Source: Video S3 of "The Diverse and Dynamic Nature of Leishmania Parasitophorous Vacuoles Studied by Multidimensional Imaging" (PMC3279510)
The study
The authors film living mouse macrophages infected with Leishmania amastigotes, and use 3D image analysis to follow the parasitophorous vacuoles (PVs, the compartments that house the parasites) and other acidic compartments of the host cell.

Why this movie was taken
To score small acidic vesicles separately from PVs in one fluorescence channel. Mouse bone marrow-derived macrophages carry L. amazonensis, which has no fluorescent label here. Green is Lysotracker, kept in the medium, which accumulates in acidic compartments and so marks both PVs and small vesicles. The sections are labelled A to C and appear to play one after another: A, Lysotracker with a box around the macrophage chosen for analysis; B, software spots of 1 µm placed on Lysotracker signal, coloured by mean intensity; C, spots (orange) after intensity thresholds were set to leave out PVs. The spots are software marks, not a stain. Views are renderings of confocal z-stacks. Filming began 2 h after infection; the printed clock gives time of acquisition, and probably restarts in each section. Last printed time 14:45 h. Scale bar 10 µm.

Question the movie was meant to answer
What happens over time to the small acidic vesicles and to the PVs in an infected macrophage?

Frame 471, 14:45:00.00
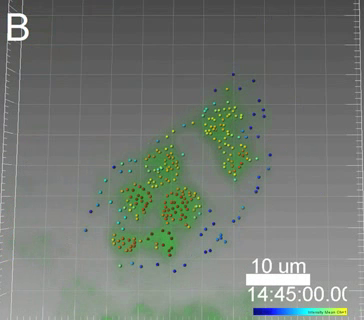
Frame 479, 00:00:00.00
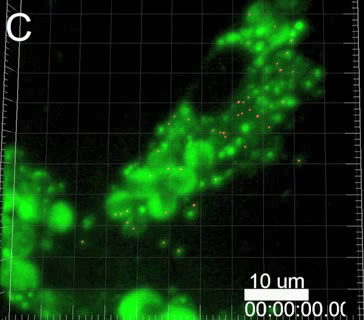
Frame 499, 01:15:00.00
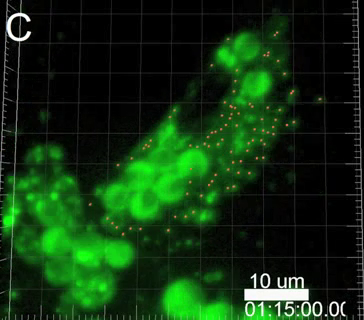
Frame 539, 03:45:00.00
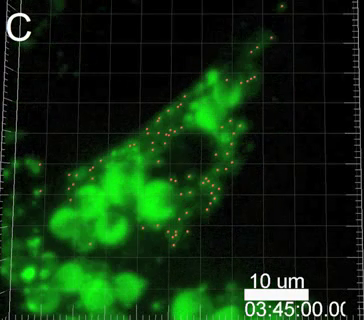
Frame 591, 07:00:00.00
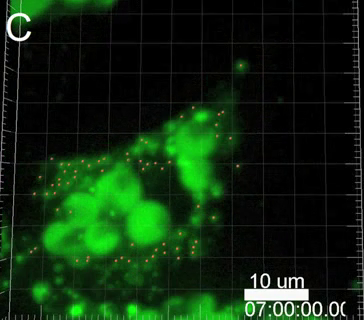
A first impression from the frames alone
One PV vanishes within 15 min while two neighbours gain size: the best candidate for a PV merger. Seen: six clear PVs at 03:15, the middle one pressed against the crescent at 03:30, and five PVs plus a dark gap at 03:45. The upper PV is then broader (about 5 to nearly 7 µm) and the crescent slightly larger. No sixth PV returns in later frames. Known: L. amazonensis PVs can fuse with one another. Inference: the size gains could hold the lost volume, more likely in the upper PV. Hiding behind a neighbour, or a missed two-step event, is not excluded.

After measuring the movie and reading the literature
Two young parasite vacuoles may merge early on
In one macrophage, about six hours into infection, one of six clustered Leishmania vacuoles disappears between two images taken 15 minutes apart while the vacuole it touched becomes suddenly and lastingly wider, which fits an early merger but was not tested in depth.

Leishmania amazonensis starts out in small separate vacuoles that swell over a day or two, and large ones are known to merge. Did two small ones merge in this macrophage? The test that would decide it, vacuole volumes in the original z-stack with parasites or membrane labelled, cannot be run on these renderings. What follows is one event in one cell.

The disappearance is seen. Six vacuoles sit in the main cluster until 03:15. At 03:30 the middle one presses against the crescent-shaped vacuole beside the nucleus. At 03:45 there are five and a dark gap. The clock is in order. Sections A and C agree, though they render the same data.

The first reader favoured the upper vacuole as recipient. The measurements lean to the crescent. Its fitted diameter was 5.7 µm for four time points, then 6.5 µm when the neighbour vanished, and 6.4-6.8 µm for the next hour; section A agrees. This is its largest lasting step among the 12 usable time points, although another vacuole shows a 0.5 µm step later with no loss. Just before, the brightest link from the middle vacuole was to the crescent, by a small margin. The cluster's bright area hardly fell. The upper vacuole could not be measured reliably.

Three results go against a merger into the crescent. It gained only 65-75% of the lost volume, if both were spheres. By the same fit, the authors' fusion in Video S4 gave a product larger than volume conservation predicts: 105 and 83 pixels became 133. And a cruder watershed area of the crescent showed no clear step. I therefore put fusion with the crescent at about 55%, a vacuole hidden in depth at 20% and fusion with the upper vacuole at 15%. Membrane continuity, mixing of contents and cause are untested.

The paper does not mention this event. Figure 2 treats the cell as pure growth with seven vacuoles, the number left afterwards. But Figure 3 reports such fusion, and Figure 3D already plots one in the first hours of another recording. The Discussion says fusion before 12 h was seldom observed. Neither of the two other recordings begun at 2 h showed one in the frames sampled. At most this is a further example of a known, uncommon event.

One detail stays open. Fused vacuoles are said to regain their earlier size, but the crescent was 7.6-7.7 µm some nine hours later. Ordinary growth could explain that, and Figure 3D shows an early fused vacuole that shrank.

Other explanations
1. M moved in depth behind R or U2: about 20%. For: depth cannot be read here; the cluster shifts between time points; R's gain is too small for the S4 pattern. Against: R becomes wider and rounder at once, and M is not seen again there to 14:45 in frames sampled. Test: the z-stack; not available.
2. M fused with U2: about 15%. For: U2 is reshaped into an arch at 03:45 and is linked to M at 03:30. Against: the link is weaker than to R, and R's simultaneous step needs another cause. Test: U2's diameter; it was run and is unreliable.
3. M split between two PVs, or lost its dye or shrank while R swelled or reshaped on its own: about 8%. For: R's gain is below M's volume, and L also shows a 0.5 µm step with no loss. Against: bright area is roughly kept, and M was bright at 03:30 (240 of 255).
4. Display or splice artefact: about 2%. Against: A and C agree and the clock is in order.

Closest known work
Nearest, opened: PMC3279510 (the source). Same species, host cell and dye; Figure 3D already plots an early fusion. New here: only that a likely further example lies unmentioned in Video S3, and that the presumed product was not seen to shrink.
PMC2998430 (opened, Real 2010): L. major promastigote PVs fuse with L. amazonensis PVs; L. major amastigote PVs do not. It summarises work on L. amazonensis PVs fusing with one another, detected only by 12 h after reinfection when both are spacious. Differs: superinfection, not sibling PVs of one infection.
Real 2008 and Lippuner 2009 (a minority of Rab5-positive L. mexicana PVs fuse in the first hours): known only as cited in these papers; searches did not return them, not opened.

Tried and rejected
- Seeded watershed: labels leak between touching PVs. R's area there did not step up clearly (1318, 1148, 1287, 1291, 1578, 1268 px from 03:15 to 04:30), which does not support the circle fit; used only for M's rough area.
- Circle fit in section B: unstable, so B gives no numerical check.
- U2 diameter: range too wide.
- R fits at 08:45-12:30 and after frame 695: poor contour; the earlier values of up to 7.9 µm at 09:00-10:00 are not relied on.
- S4 by inscribed discs, 106 and 83 to 125 px: replaced by the same edge fit used here.
- Counting dark parasite bodies: not resolvable without a label.

